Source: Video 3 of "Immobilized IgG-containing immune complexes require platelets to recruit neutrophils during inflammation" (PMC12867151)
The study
The authors examine how platelets and neutrophils behave where IgG-containing immune complexes are deposited, using human and mouse cells in flow chambers and a mouse model of autoantibody-mediated arthritis (K/BxN serum transfer). Mice normally lack the human Fc receptor FcγRIIA, so transgenic mice carrying it are used.

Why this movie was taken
It is the healthy, non-arthritic animal in the intravital imaging set; other movies show arthritic mice given a control or a blocking antibody. The joint vasculature of the ankle is filmed in a living FCGR2A-TGN::Ly6gCre+/-::Rosa26-TdT+/-::CD41-YFP+/- mouse. Neutrophils carry tdTomato (red); platelets carry YFP, displayed in cyan. Single panel, magnification 200x, scale bar 50 µm. About 10 s of real time is played in slow motion (0.2x); the printed clock is min:s, from 00:00 to 00:09. The file has 1000 frames. No structures are labelled in the frames.

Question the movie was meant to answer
How do neutrophils and platelets behave in the ankle joint vasculature of a healthy mouse?

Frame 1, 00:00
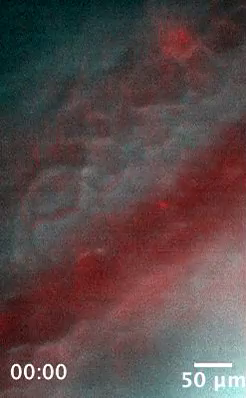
This is the blood supply of a healthy ankle joint, where circulating neutrophils and platelets pass through vessels lined by resting endothelium. The wide diagonal band, roughly 75 µm across, is probably a venule, the vessel type in which leukocytes usually leave the blood. Its lumen looks reddish mainly because the YFP-channel background falls to about half that of the tissue, while the tdTomato background is about the same inside as on the fat-cell side. Haemoglobin absorption is a likely reason, so the tint does not mean the lumen is full of neutrophils. The rounded outline beside it, about 70 µm wide, may be a fat cell in the surrounding tissue.

In quiet vessels, endothelium shows few adhesion molecules, so neutrophils mostly flow past or roll briefly, while platelets circulate singly without sticking. In K/BxN arthritis, autoantibodies form IgG complexes in the joint. Human FcγRIIA, which mice normally lack, lets the platelets and neutrophils of these transgenic mice bind such complexes. This animal received no arthritis serum, so it sets the baseline.

At this moment the vessel looks quiet. One compact tdTomato spot near the vessel margin is about the size of a neutrophil; a single frame cannot say whether it is flowing, rolling or stuck. The larger, blurred patch farther away exceeds one cell and may be out-of-focus neutrophils. YFP is diffuse, with no distinct platelet aggregate on the wall.

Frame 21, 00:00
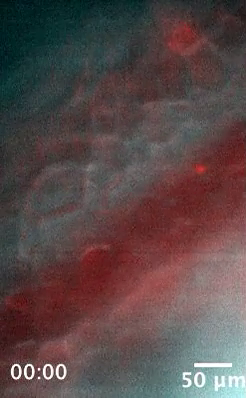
The neutrophil at the vessel margin is travelling along the wall, so it was not stuck. It advances roughly 60 µm relative to the tissue, which itself shifts slightly, in an estimated 0.2 s or so. It moves, nearly stalls, then speeds away. That unevenness fits a brief tether to the endothelium: P-selectin on the vessel wall can catch PSGL-1 on a neutrophil, and flow then breaks the few bonds because nothing triggers integrin-mediated arrest. The average, near 300 µm/s, is fast for steady rolling, so this is probably a short contact at most. A dip in pulsatile flow or jostling by red cells could also slow it, and unlabelled red cells cannot be followed here to decide.

The larger tdTomato patch stays fixed relative to the tissue, so it is not a group of flowing neutrophils; it may be stationary cells or autofluorescent tissue. Platelet YFP remains diffuse, with no discrete aggregate on the wall or visible on the moving neutrophil.

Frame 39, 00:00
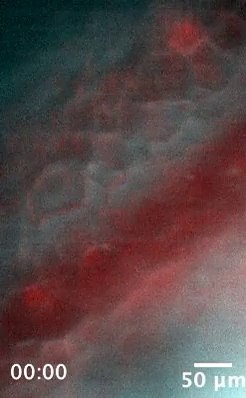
The neutrophil keeps going along the wall and is carried out of view, so any contact it made did not mature into arrest. It covers about 65 µm in roughly 0.12 s, over 500 µm/s, well above the usual rolling speeds of tens of microns per second (33 µm/s on P-selectin in mouse muscle venules, PMC3102115). Before it leaves, a second neutrophil crosses the opposite half of the lumen at over 2 mm/s, seen for only a few hundredths of a second. Cells well inside the stream therefore travel several times faster than those by the wall, as expected where flow slows toward the endothelium, and the first cell probably moved freely or nearly so in this slower layer. That weakens the tether idea.

Upstream, a blurred tdTomato body, probably one or more out-of-focus neutrophils, advances the same way and brightens. It moves about 20 µm beyond tissue drift in 0.18 s, near 115 µm/s. Slower plasma close to the wall or brief selectin contacts could explain the lag; this interval is too short to tell. No platelet aggregate forms on the endothelium.

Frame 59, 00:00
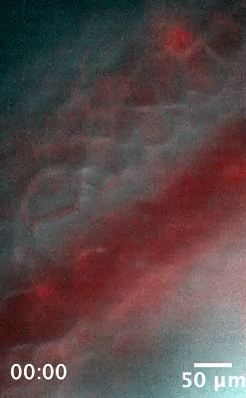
The lagging neutrophil keeps creeping along the vessel margin, far more slowly than the one that left and without settling into arrest. It gains about 20–25 µm on the tissue in roughly 0.2 s, near 120 µm/s on average, in uneven steps: a short advance, a near-stall, then movement again. Midway, its blur sharpens to a compact spot before dimming, so this is probably a single cell passing through focus rather than a group. Brief P-selectin–PSGL-1 bonds that break under flow could cause the stalls, but so could pulsatile flow or crowding by red cells; the speed remains above typical steady rolling.

Further along the same margin, a rounded, curved edge drifts only with the tissue. It is probably part of the vessel wall or a branch opening, and the varying tdTomato signal beneath it cannot be assigned to a moving cell. Platelet YFP still shows no aggregate on the wall or on the neutrophil.

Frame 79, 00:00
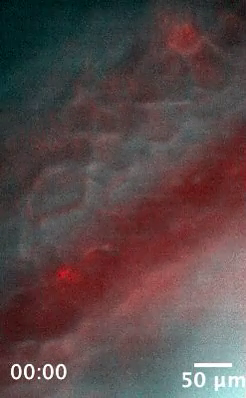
The slow neutrophil advances along the venule margin at changing speed, still without arresting. It creeps for the first 0.08 s or so, then moves faster, gaining about 30 µm on the tissue over the whole 0.2 s, near 150 µm/s, and it is still moving at the end. As it advances it sharpens into one compact tdTomato spot, which strengthens the reading of a single cell coming into focus.

Pauses and releases could reflect selectin bonds forming and breaking, without the chemokine signal that locks integrins. Tissue movement is a rival: the joint is displaced by about 5 µm as the cell creeps, and swings back as it speeds up. A similar displacement opened the movie, about 0.6 s earlier. That interval is too long for a mouse heartbeat and fits breathing, since an anaesthetised mouse may breathe about 135 times a minute while its heart beats at 200 or more (PMC10911610). Each breath could briefly alter flow or focus. Comparing several neutrophils would help, because a flow change should slow them together whereas bonds would stall them independently.

Platelet YFP shows no distinct aggregate on the neutrophil or endothelium.

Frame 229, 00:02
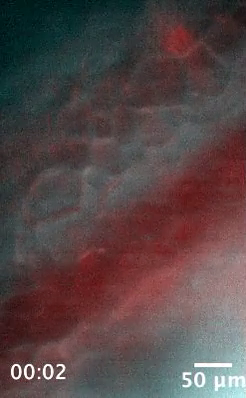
The slow neutrophil speeds up, slows again further along the wall and is then carried away, leaving no neutrophil attached to the visible venule wall. It is one cell throughout: it creeps past the curved edge, then runs along the margin at about 600 µm/s for some 0.25 s. It drops to near 150 µm/s for about 0.3 s as a compact tdTomato spot and finally leaves at about 400 µm/s. The second slow phase falls on nearly the same stretch of wall where the first neutrophil of the movie hesitated. A local feature, such as a patch offering a few selectin bonds or a pocket of slower flow, could brake both. A tissue jolt accompanies the start of this slowing, but the slowing outlasts it, so breathing alone does not explain it. While this cell runs along the wall, another neutrophil crosses the lumen at about 2 mm/s.

The curved edge on the margin stays after the neutrophil has gone, strengthening its reading as vessel wall or a branch opening. The large tdTomato patch outside the venule also keeps its place, so it is stationary cells or tissue signal. Platelet YFP shows no lasting aggregate, as expected without deposited immune complexes.

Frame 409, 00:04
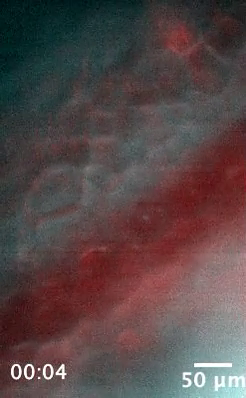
Flow through this healthy venule sweeps neutrophils along: a compact tdTomato-positive neutrophil near the margin crosses the view in under 0.2 s, at about 1.9 mm/s, far too fast for any adhesion. Beyond the venule's opposite edge, a blurred tdTomato body about 25–30 µm across appears in the last 0.4 s and creeps at about 45 µm/s. It is probably an out-of-focus neutrophil in a neighbouring small vessel or at a deeper wall. Its speed lies in the range of selectin rolling in unstimulated mouse venules (33–60 µm/s; PMC3102115, PMC3919751), but a tight capillary fit would look the same. It is not arrested, and it shows that slow neutrophils are not absent from healthy joint tissue.

Small YFP points travel along the lumen in the flow direction, most often near 400 µm/s; the clearest can be followed for about 0.1–0.2 s, and points in the tissue do not stream this way. They are probably single platelets near the wall. None is seen to stop, and no platelet aggregate builds on the endothelium, consistent with a wall lacking immune complexes for FcγRIIA to bind. The larger tdTomato patch and the curved edge keep their positions, and the signal beneath that edge still cannot be assigned to an adherent cell.

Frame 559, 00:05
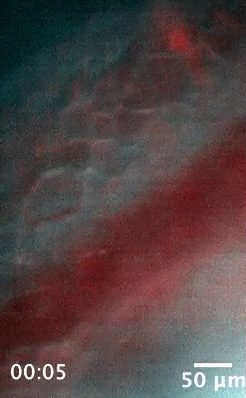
A neutrophil nearly stops beside the venule's other margin, creeps, then breaks free in steps and is swept away. The blurred body first seen beyond that margin fades, and within about 0.05 s a tdTomato body appears some 50 µm further along, probably the same cell after a quick slip, though that gap is not resolved. From here one cell can be followed to its exit. It stays almost still for about 0.15 s, creeps at about 40 µm/s for another 0.4 s, and sharpens as it comes into focus. It then gains about 120 µm in the last half second before leaving, with one more brief slowing on the way.

Holding, creeping and sudden release fit a few selectin bonds that break under flow. A tissue jolt occurs during the creeping, but the hold begins before it and release follows it, so the movement does not set the timing. A snug fit in a small vessel remains possible. Meanwhile another neutrophil passes through the main lumen at over 2 mm/s, so flow there has not stopped.

Two small YFP points, probably single platelets, are followed along the near margin for about 0.3 and 0.55 s at roughly 200–230 µm/s without arresting. By the end, no neutrophil is clearly attached to either margin, and no platelet aggregate has formed.

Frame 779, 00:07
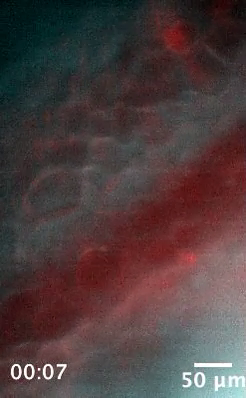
Neutrophils travel at very different speeds side by side, so the slow one probably owes its pauses to more than a shared change in flow. Beyond the margin opposite the curved edge, a blurred tdTomato body creeps in, then barely moves for about 0.3 s. It steps forward, brightens into a compact spot and holds for about 0.15 s at the place where the previous slow neutrophil held. In the last 0.4 s it gains roughly 70 µm on the tissue, near 170 µm/s, and it is still moving at the end, so it has not arrested.

During that second hold, another neutrophil runs past the curved edge and through the main vessel at about 1.8 mm/s without slowing, as one did at about 2 mm/s near 00:06. Flow in the main vessel is therefore brisk while the slow cell waits. Two cells held at one place suggest a local brake: a patch offering selectin bonds, slow flow near the wall, or a tight spot in a separate small vessel.

Outside the venule, just before 00:06, a blurred tdTomato body travels roughly 80 µm in 0.3 s to the large stationary patch, makes it briefly brighter and rounder, and is lost there. This is probably a neutrophil arriving by a small vessel and leaving focus, which suggests the patch lies on a blood route. No platelet aggregate forms on the wall or on the neutrophils.

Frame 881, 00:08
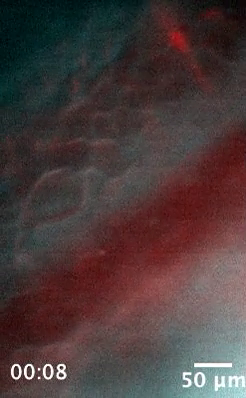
The slow neutrophil at the margin did not arrest: it slows once more, about where the previous slow cell did, then speeds up and leaves view some 0.2 s after the last note. A tissue jolt coincides with this slowing, so breathing may contribute here. Another neutrophil then passes faintly along the same side at about 1 mm/s near 00:08, and no neutrophil remains attached to either margin. Whatever held the slow cell, selectin bonds or slower flow near the wall, was reversible. That fits endothelium that gives no signal to lock neutrophil integrins.

The stationary tdTomato patch outside the venule now resolves into a compact body, roughly 20–25 µm across, on a straight strand about 10–15 µm wide. The fat-cell-like outline sharpens as the curved edge at the venule margin fades, all around a large tissue jolt, so the focal depth has shifted and the patch itself has probably not changed. The strand may be a small vessel holding one or a few neutrophils, but autofluorescent tissue remains possible. If they are neutrophils, not every one in this healthy joint is moving.

YFP shows no platelet aggregate on the venule wall or this body.

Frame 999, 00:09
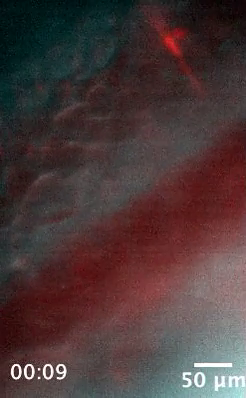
Neutrophils in this healthy joint travel in two regimes, fast through the venule and slow in what is probably a side branch. Three cells cross the venule region within about 0.6 s. One moves at about 2 mm/s. The next runs along the margin opposite the curved edge at about 1.1 mm/s, past both places where earlier cells held, without pausing. The third, a compact tdTomato cell, speeds up from about 1.1 to 1.6 mm/s, fitting free flow without tethering. A fixed obstruction should have slowed the second cell too, so the earlier holds more likely came from passing contacts with the wall, unless this cell ran at another depth.

Outside the venule, a small tdTomato body advances about 40 µm in roughly 1.1 s toward the stationary body on the strand, until the two overlap. It barely moves at first, then goes at about 50 µm/s. It takes much the same route as the body that reached the patch just before 00:06, which favours a small vessel carrying neutrophils to the strand, although the bodies may lie at different depths. A capillary narrower than the cell could slow it, as could selectin-mediated rolling; arrest cannot be judged in so short a time.

No platelet aggregate appears on these cells or the venule wall.

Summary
Blood flow in this healthy joint carries neutrophils along vessel walls faster than any contacts can mature into arrest. Many cross the main vessel at 1–2 mm/s or more (00:00, 00:01, 00:03, 00:04, 00:06, 00:07, 00:08–00:09). A few near the margins slow. One passed at 300–500 µm/s at 00:00. A second was followed continuously to 00:01, alternating between about 110–150 and 400–600 µm/s, and slowed where the first had hesitated. Beyond the opposite margin, two cells (00:03–00:05 and 00:06–00:08) crept, held for about 0.15 s at the same place, then broke free and left. A later cell (00:09) passed that place at 1.1 mm/s without pausing. Short selectin bonds could explain the slowing, but slower flow near the wall or separate small vessels could too.

Tissue jolts recur every 0.6 s early and every 0.75–0.9 s later, with the last gap over 1 s. That is too slow for a mouse heartbeat and fits breathing. Outside the venule, a tdTomato body on a strand persisted. Small YFP points streamed along the lumen, and no aggregate formed.

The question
Largely yes. In this healthy mouse, neutrophils pass through the main vessel or slow briefly, with no arrest at its margins. Platelets appear as single points moving with the flow, typically near 400 µm/s; two were followed at 200–230 µm/s (00:04–00:05) and none was seen to stop. No platelet aggregate appears on the wall or on a neutrophil, as expected without deposited immune complexes. Platelet signal is weak, so small or brief attachments could be missed. In the companion movie of an arthritic mouse given control antibody, by contrast, about 20 tdTomato bodies keep their places for most of the 10 s, at twice the magnification. One animal per movie cannot establish adhesion rates, and this movie alone does not test FcγRIIA.

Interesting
First, the tdTomato strand outside the venule, clearest at 00:09, carries a persistent body, and two further bodies reached it by much the same route (just before 00:06 and at 00:09). It may be a capillary retaining neutrophils even in health. Confidence is moderate for a vessel and low for retained neutrophils, because focus shifts and autofluorescence remain possible. A perfused endothelial label, z-stacks and a tdTomato-negative littermate would test this.

Second, neutrophils slow at repeated places. Taking 2 mm/s as centreline flow, a common estimate (formula in PMC3102115) puts the slowest free-flowing cell at roughly 0.2 mm/s, so cells at 40–150 µm/s would count as touching the wall if they are in this vessel. Resting joint endothelium, or surgery, may offer a few selectin bonds. Confidence is low to moderate. Blocking P-selectin or PSGL-1, while tracking many cells alongside flow tracers, would separate bonds from slow flow.

Third, the jolts become less frequent and larger, and after roughly frame 880 the focal depth changes although the tissue returns sideways to nearly the same place. Slower, deeper breathing under anaesthesia is likely (moderate confidence). Jolts coincide with some pauses, but others begin before them or outlast them. Recording respiration and ECG would show whether neutrophil pauses follow either rhythm.

